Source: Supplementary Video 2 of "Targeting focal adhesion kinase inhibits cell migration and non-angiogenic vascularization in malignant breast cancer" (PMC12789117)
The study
The authors treat two human breast cancer cell lines, JIMT-1 (HER2-positive, trastuzumab-resistant) and MDA-MB-231 (triple-negative), with defactinib, a selective FAK inhibitor, and examine cell shape, movement and the arrangement of cells in culture, and tumours in mice.

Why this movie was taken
It is the drug-treated JIMT-1 film of a tube formation assay; a separate movie shows JIMT-1 cells with DMSO as control. Cells were seeded on Matrigel in complete EBM-2 medium with 5 µM defactinib and filmed at 37 °C and 5% CO2. Single panel, phase contrast, no fluorescent marker. The methods give imaging "at 2 min and 30-s intervals for up to 24 h after cell seeding"; the exact interval and duration of this 144-frame file are unsure. No clock or scale bar is visible in the frames supplied.

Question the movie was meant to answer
How do JIMT-1 cells move and arrange themselves on Matrigel over time in the presence of defactinib, and do they form tube-like structures?

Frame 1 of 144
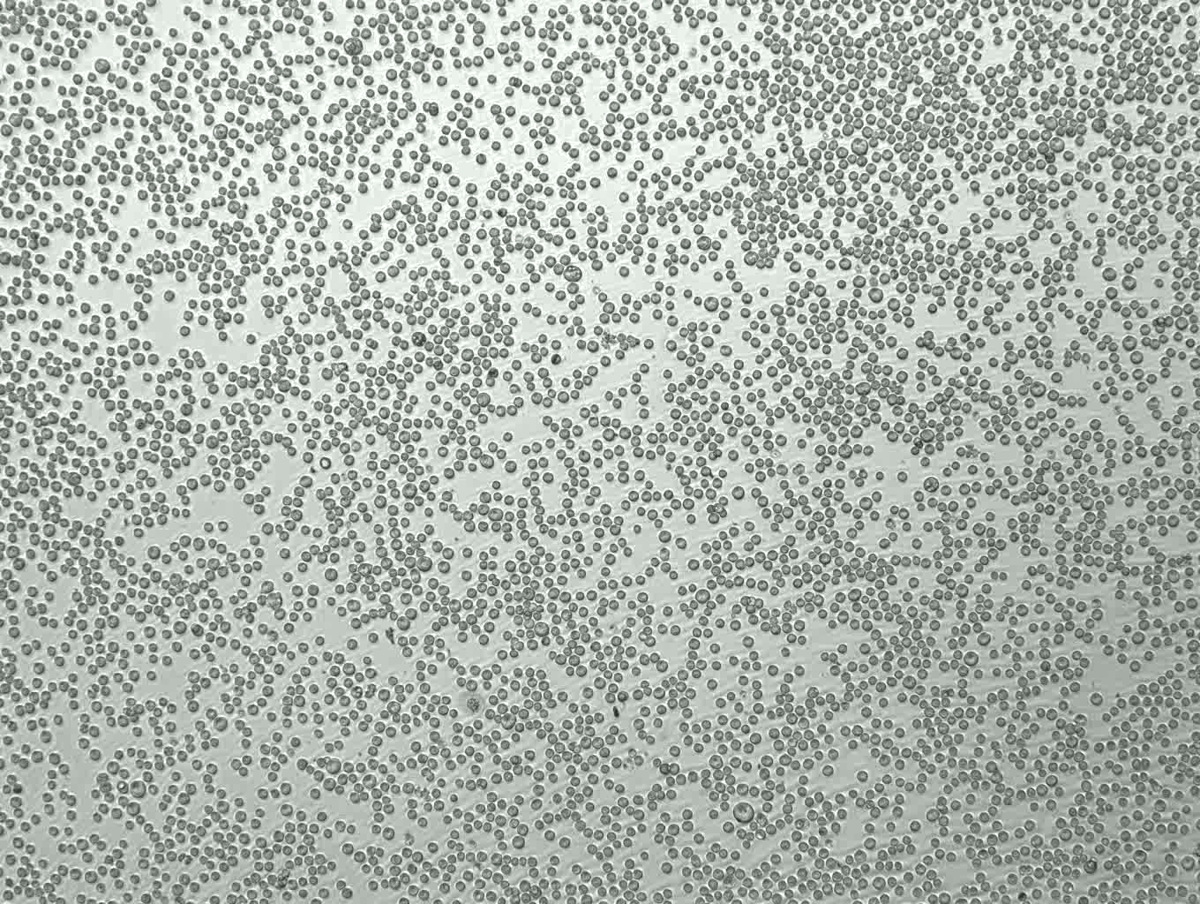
These JIMT-1 breast cancer cells have just settled on Matrigel, a soft basement-membrane gel rich in laminin and collagen IV, and have not yet organised. Nearly every cell is a smooth sphere with no visible protrusion, as expected of cells freshly detached from culture, whose cortical tension keeps them round until integrins engage the matrix. Most still sit singly; where they touch, they keep separate round outlines, so these contacts probably reflect chance settling rather than firm cohesion. Density is already uneven, with crowded patches beside bare gel, which could bias where cells later gather. A few much larger cells may be polyploid or about to divide, and scattered dark, shrunken bodies are probably dead cells.

On such gels, cells capable of vascular mimicry typically attach, extend protrusions, pull on the matrix and one another, and align into cords enclosing empty meshes. FAK, recruited to clustered integrins, autophosphorylates and works with Src to drive adhesion turnover, Rac-dependent protrusion and regulated contractility. Defactinib blocks its kinase activity, though not necessarily its scaffolding role or cadherin-based cell–cell adhesion. The film therefore asks whether drug-treated cells can still spread, move and build cords, or instead stay round or clump. Roundness now cannot be credited to the drug, since untreated cells should start this way too.

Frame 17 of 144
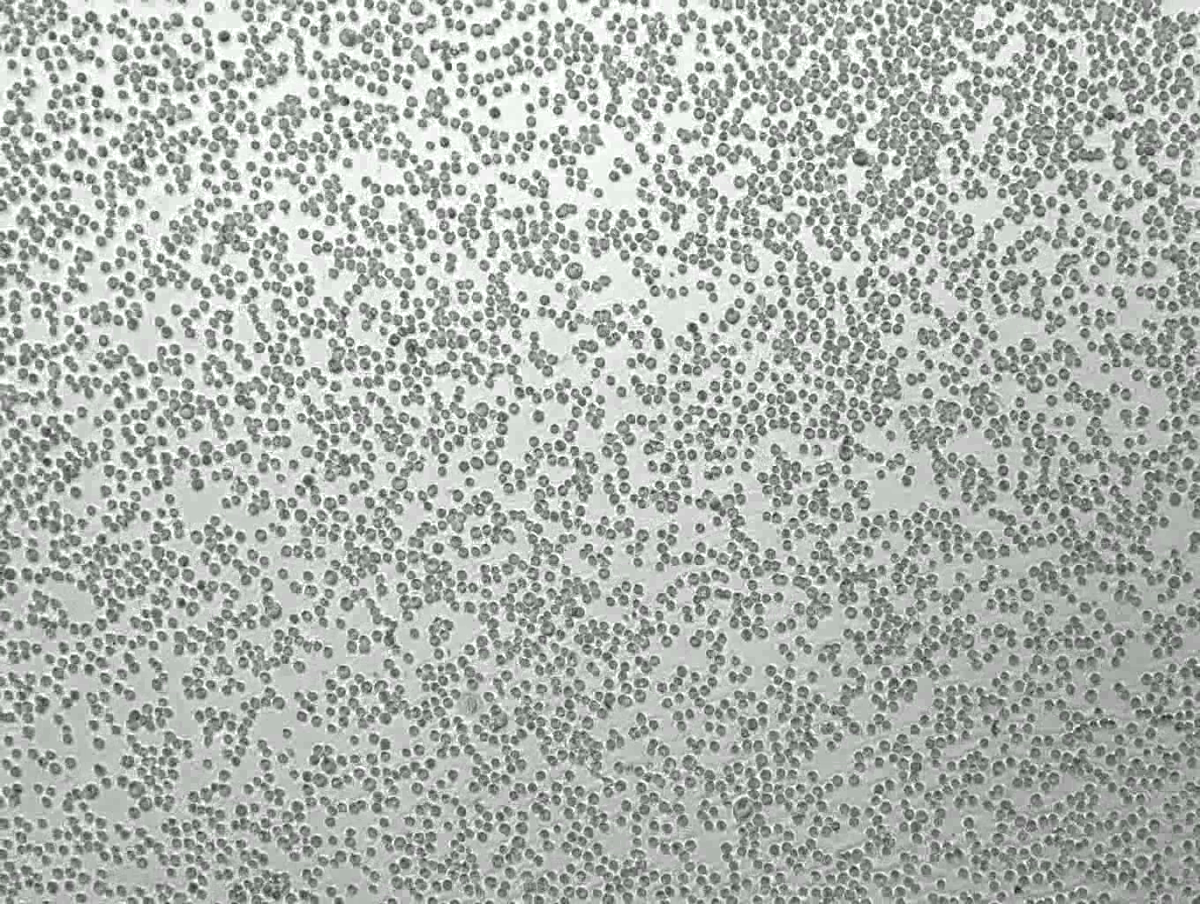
The JIMT-1 cells are beginning to associate locally but have not built a network: more now sit in pairs and small clumps, while most remain compact, with no long protrusions or cords. The largest rearrangement comes at the start, when the bare patches change place within a few frames. The cells shift in different directions instead of drifting together, and their typical step falls from roughly a tenth of a cell diameter per frame to less than half of that. This is probably jostling as loosely held cells settle and then gain a grip on the gel, since none has visibly spread enough to crawl. Neighbours then draw into contact, and some outlines become less perfectly circular, perhaps from cortical blebbing or weak attachment.

The clumps probably form when jostling cells meet and hold on through cadherins, which do not require FAK activity. In the DMSO film, many cells have already elongated by this frame, and rows of them are opening gaps in the layer. Soft Matrigel and early timing therefore do not by themselves keep JIMT-1 cells round, provided both films start equally soon after seeding. The lack of spreading here fits impaired integrin–FAK signalling to Rac and adhesion turnover. Whether the clumps later elongate and join, or simply compact, will be more informative.

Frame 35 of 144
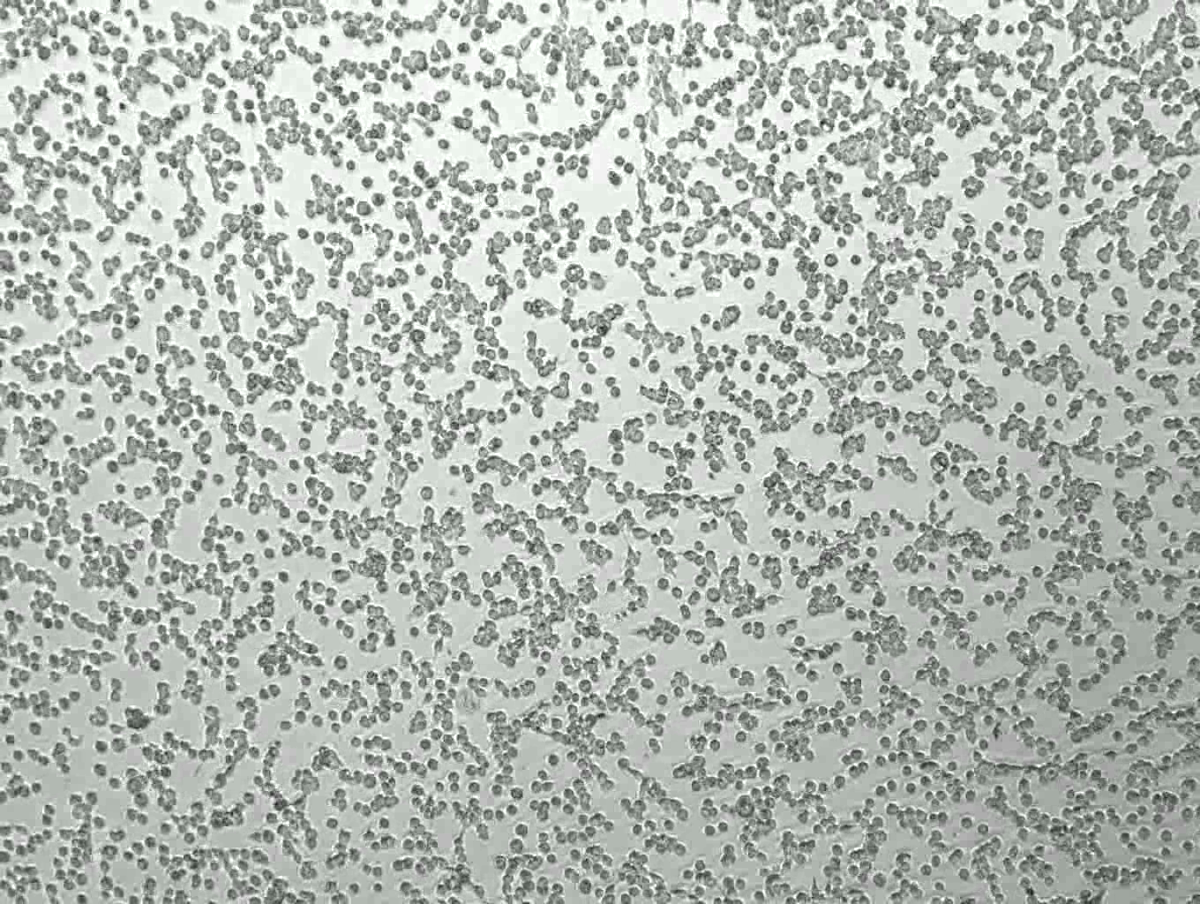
The JIMT-1 cells are now cohering into short chains and compact islands, and a minority are elongating, so defactinib has not abolished adhesion or shape change. Clumping builds gradually as neighbours close gaps of roughly a cell diameter or two, enlarging the bare gel between them, while the main clearings stay in place. This favours local capture and cadherin-based adhesion over long-range migration, though cells tugging one another through the soft gel could contribute.

Roughly midway through the interval, thin, spindle-like profiles appear and then persist. Several run parallel, especially where faint streaks already marked the gel, so these cells may be spreading along creases or stiffer, thinner matrix; some lines could be gel folds themselves. Spreading is thus later and sparser than in the DMSO film, where elongated cells already form connected rows around bare gaps, but it is not absent. Defactinib also inhibits the related kinase Pyk2 [PMC4844649], so Pyk2 is an unlikely substitute. Incomplete inhibition, FAK's scaffolding role or FAK-independent integrin signalling could support this elongation. Most cells remain round, and the chains do not yet join into a closed mesh.

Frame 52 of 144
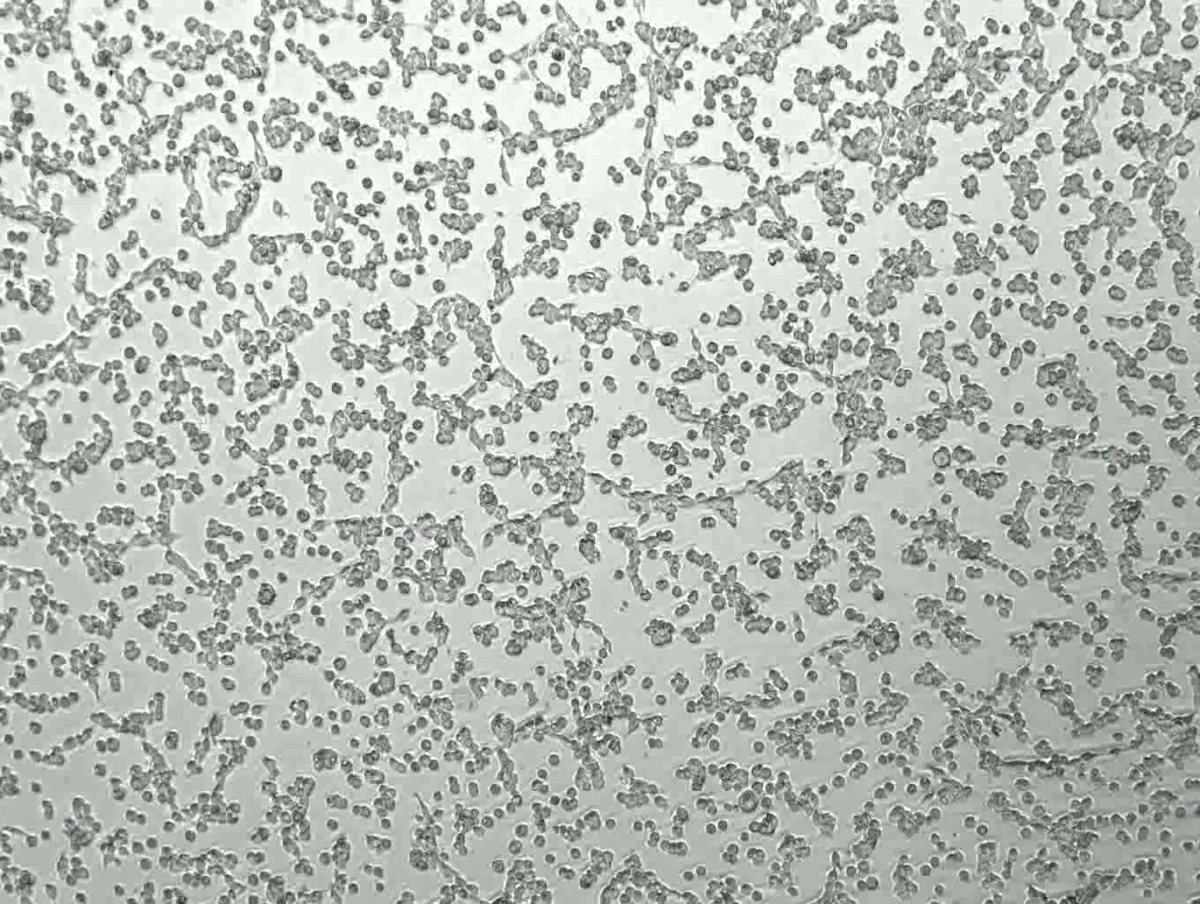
The JIMT-1 cells are now turning local clumps into multicellular cords, so 5 µM defactinib does not prevent the first steps of network assembly. A short row near the centre of the field recruits neighbours and, soon after the middle of the interval, becomes a continuous arc bordering bare gel and ending in a larger cell cluster. It then largely holds its position. Elsewhere, narrow cells and thin strands link islands, and a few chains curve around small clearings.

Tapered, nearly straight links suggest tension, probably from actomyosin pulling through cell–cell contacts and the compliant gel. That gives traction more weight than I allowed earlier, alongside chance contact and cadherin adhesion. Creases may still guide some strands, but links also appear where no streak was evident. Many cells remain round or in compact clumps, and the mesh is patchy. At the same frame the DMSO-treated cells form a connected mesh around many closed openings, from a similar starting density, so the drug probably delays or limits linking rather than blocking it. Phase contrast cannot show whether any cord has a lumen.

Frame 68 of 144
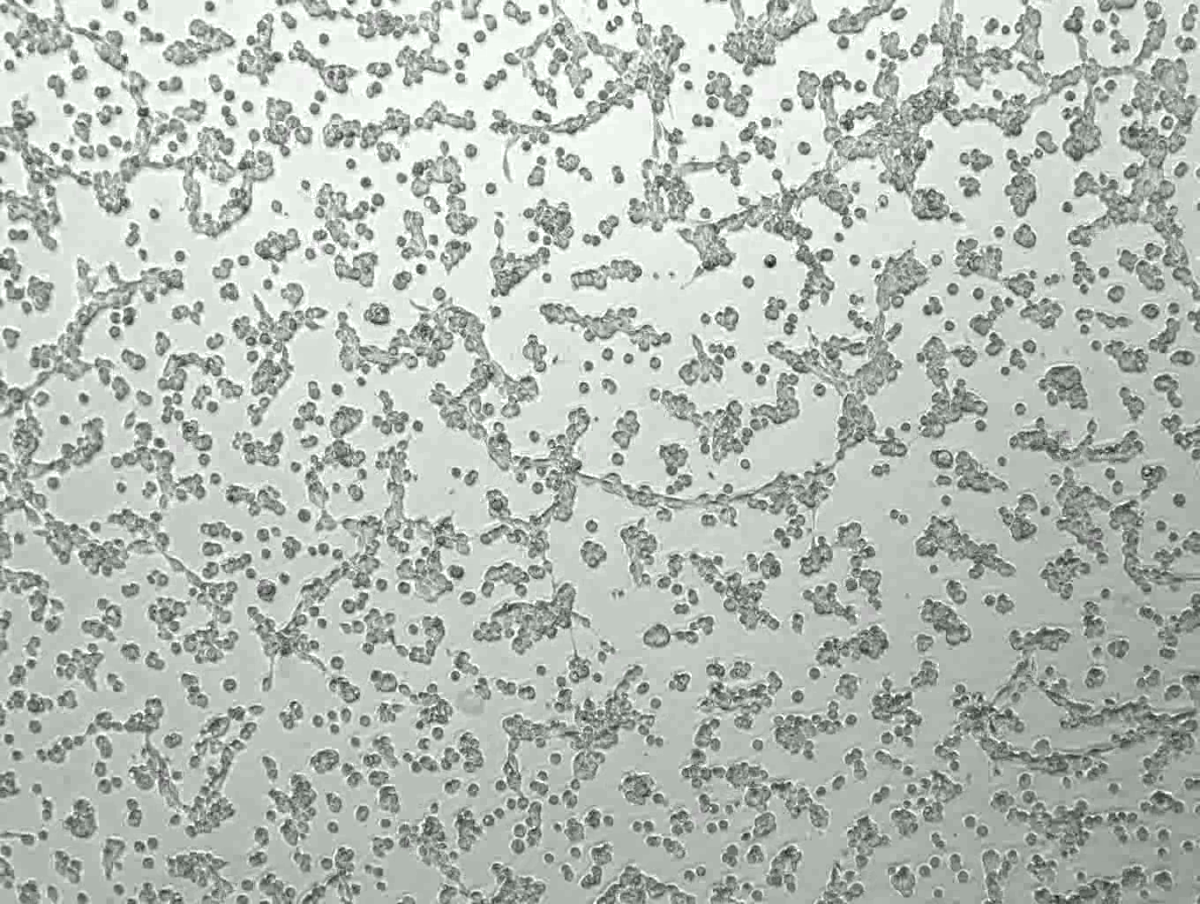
The JIMT-1 cells are now joining separate cords and islands into larger, partly closed loops, so network assembly continues in defactinib. The central arc stays in place while the cluster at one end draws together and links with a chain above it; its other end joins a second chain, leaving an incomplete ring around a large clearing. Just inside that clearing, an island gradually compacts and shifts onto the neighbouring cord, trailing a pointed process toward the gel. Such directed merging, with tapering strands radiating from other clusters, strengthens the case for traction: actomyosin tension, carried through cadherin contacts and matrix, probably reels neighbours in. In other work JIMT-1 tube formation depended on Rho activity, which drives such contraction [PMC6683360].

Cords also thicken as adjacent cells join, while the surrounding gel clears. Yet several islands inside the ring shorten or compact without connecting, and many cells remain round and single. Cohesion and pulling thus persist, whereas individual spreading stays limited. Incomplete FAK inhibition or FAK-independent contractility could explain the pulling. Low density or soft gel is a poor explanation for the gaps, because DMSO-treated cells seeded at similar density on Matrigel have closed a mesh by this frame.

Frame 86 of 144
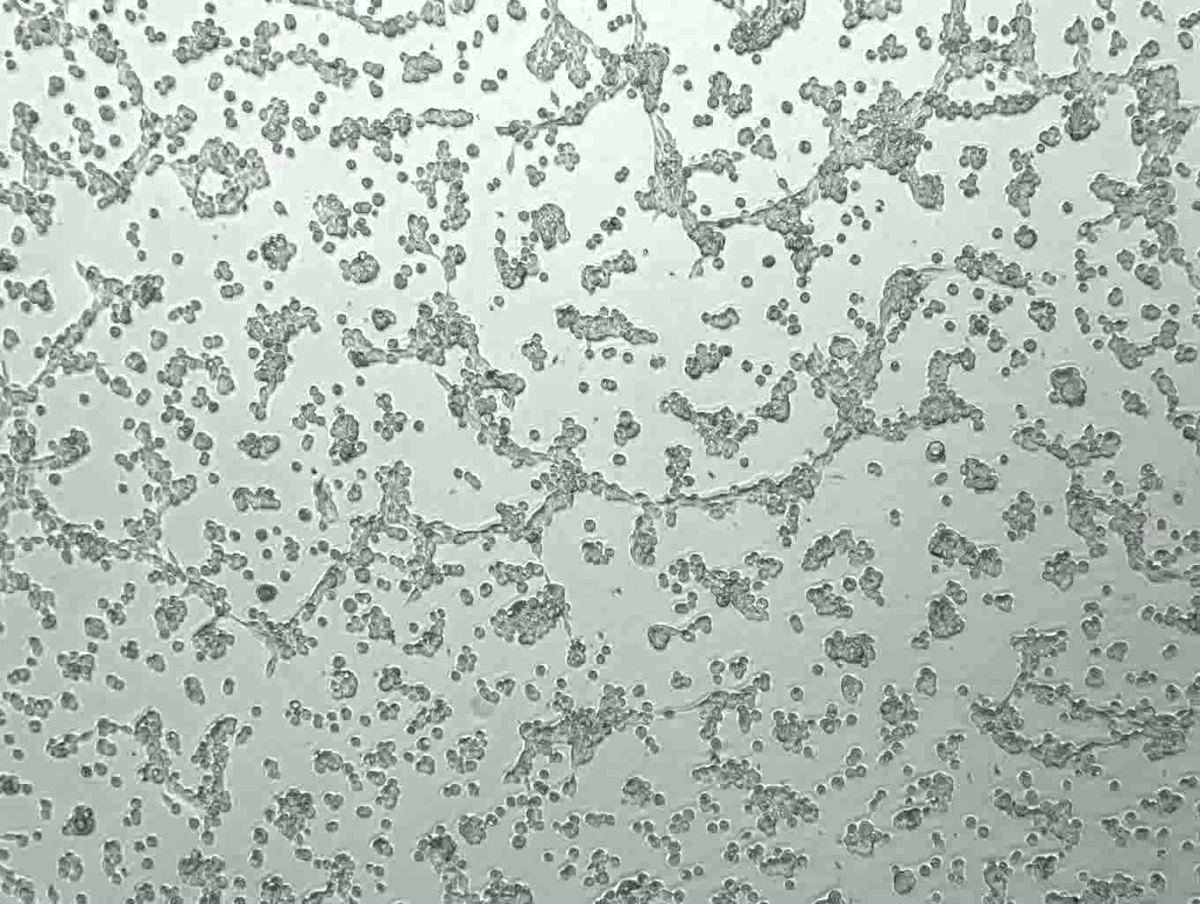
The JIMT-1 cells are now consolidating and extending the cords more than starting new ones, so tension and cohesion still operate in defactinib. The central arc keeps its place but lengthens at both ends. On one side a loose row closes into a continuous cord. On the other, the end cluster gains two links by about midway through the interval: a thin contact to an island beside it fills into a row of cells, and the chain rising from it bridges to a neighbouring island; both then hold. In the cord across the clearing, a loose strand gradually becomes a smooth bundle of aligned, elongated cells, and side islands are drawn against it, as expected if actomyosin pulls along cell contacts and matrix. Elsewhere a hooked chain closes into a small ring.

Unconnected islands mostly shorten and round up, probably because cohesion wins where no neighbour offers a counter-pull. The set of parallel cords noted along gel streaks also shortens and compacts, so these lines were at least partly cellular. The large ring stays open, and many single cells remain round.

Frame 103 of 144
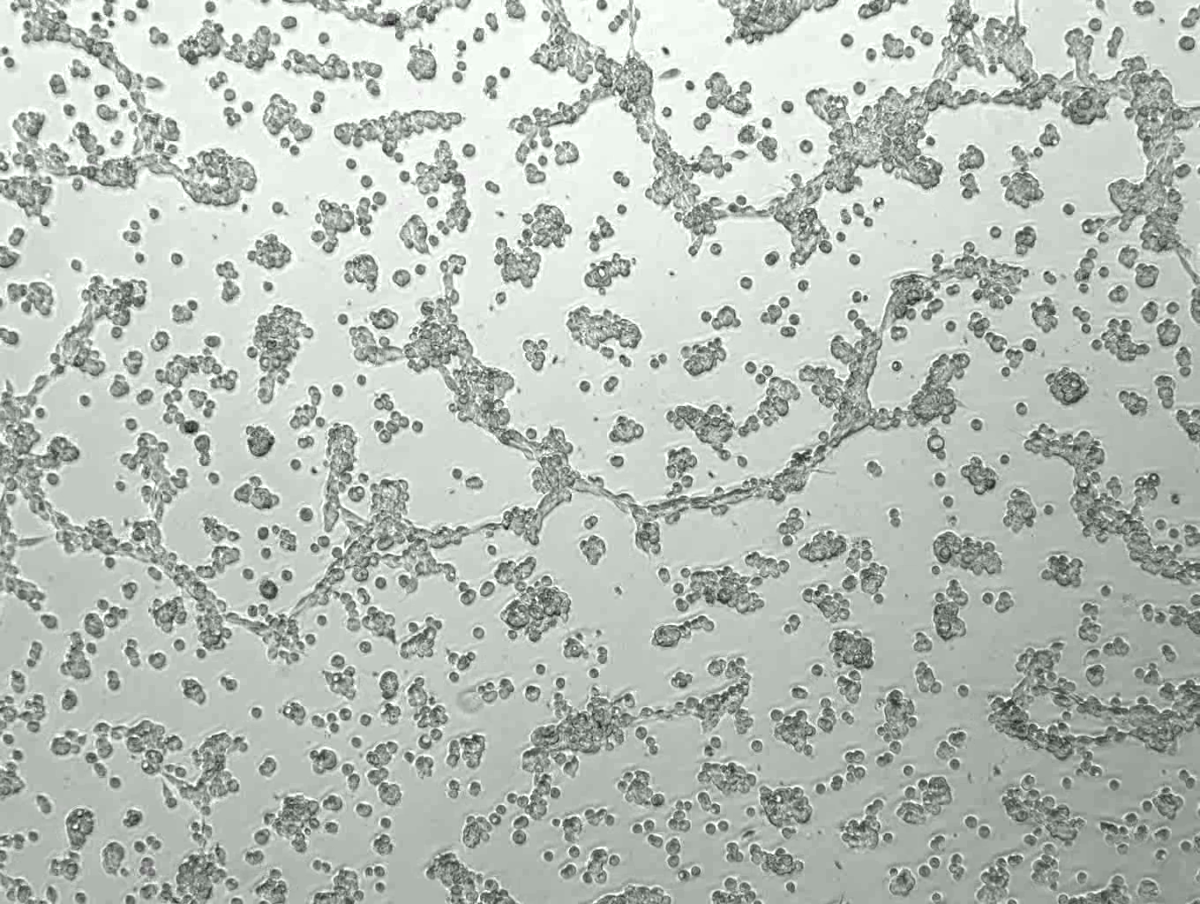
The JIMT-1 cells are now tightening the network they have, shortening some links and losing others, as expected if contractile tension outpaces new spreading. The central arc stays anchored while its cords become smoother and its junctions denser. An island hanging below it draws up toward it, and the arc bends to a blunt angle where the two join, as expected if each pulls on the other. The arm rising from its end cluster gradually turns from a lumpy column into a narrower, straighter bundle, and the short bridge in the upper cord becomes thin and taut, while a pointed process hanging beside it shortens.

The small ring I described closing earlier narrows as its two strands to the neighbouring chain come together into one, but a small gap remains at its centre; cohesion is probably gaining on the matrix holding it open. The island already linked to the arc's opposite end draws into a tapered rod. But the thin strand from the arc's near junction to an island below it no longer spans the gap late in the interval, perhaps because adhesion failed under load. The large ring remains open. The DMSO-treated network is still a connected mesh at this frame, so breaking into islands is not simply what these cells always do on Matrigel; weaker spreading or matrix anchorage under the drug could explain it.

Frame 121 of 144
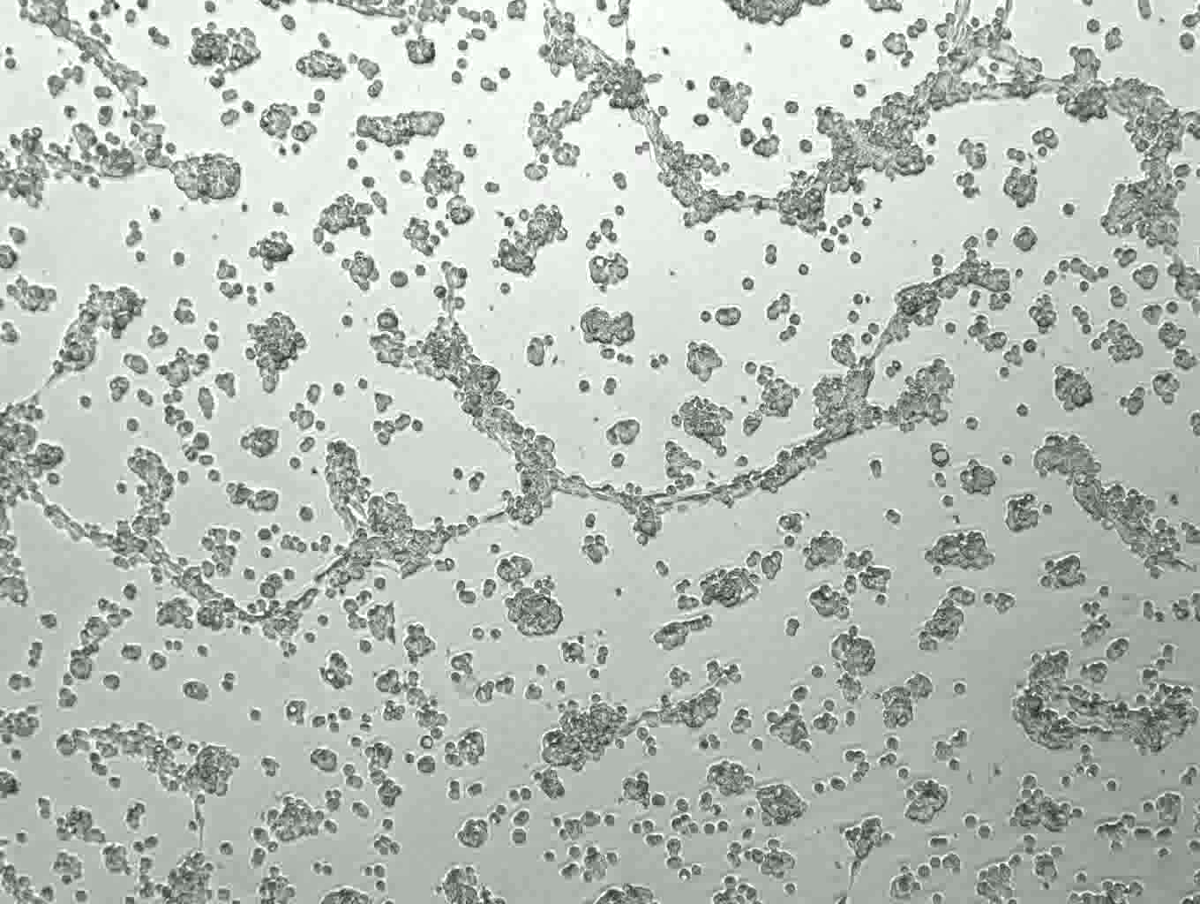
The JIMT-1 network is still under tension and is coarsening in defactinib: cells are drawn into fewer, denser nodes joined by narrower links, and no major new branch forms. At the arc's near junction, two neighbouring clusters merge into one, leaving a taut strand to the cord beyond. At its opposite end, the tapered rod shortens into a compact mass, and the rising arm tilts and thins while the chain at its tip draws in, as expected if contractility pulls cells toward the nodes. The small ring now loses its opening and becomes a solid mass on a short neck, so cohesion probably won over the matrix holding it open. The paired cords along the gel streaks also close toward each other, narrowing the slit between them.

The short bridge in the upper cord first stays thin, then late in the interval becomes beaded and thicker as its flanking lobes retract. Its cells are probably losing stretch or being joined by neighbours. Free-ended cords and islands shorten and round, whereas cords held at both ends persist, supporting the counter-pull idea. The large ring remains open and many single cells stay round, so these cells contract and cohere more readily than they spread.

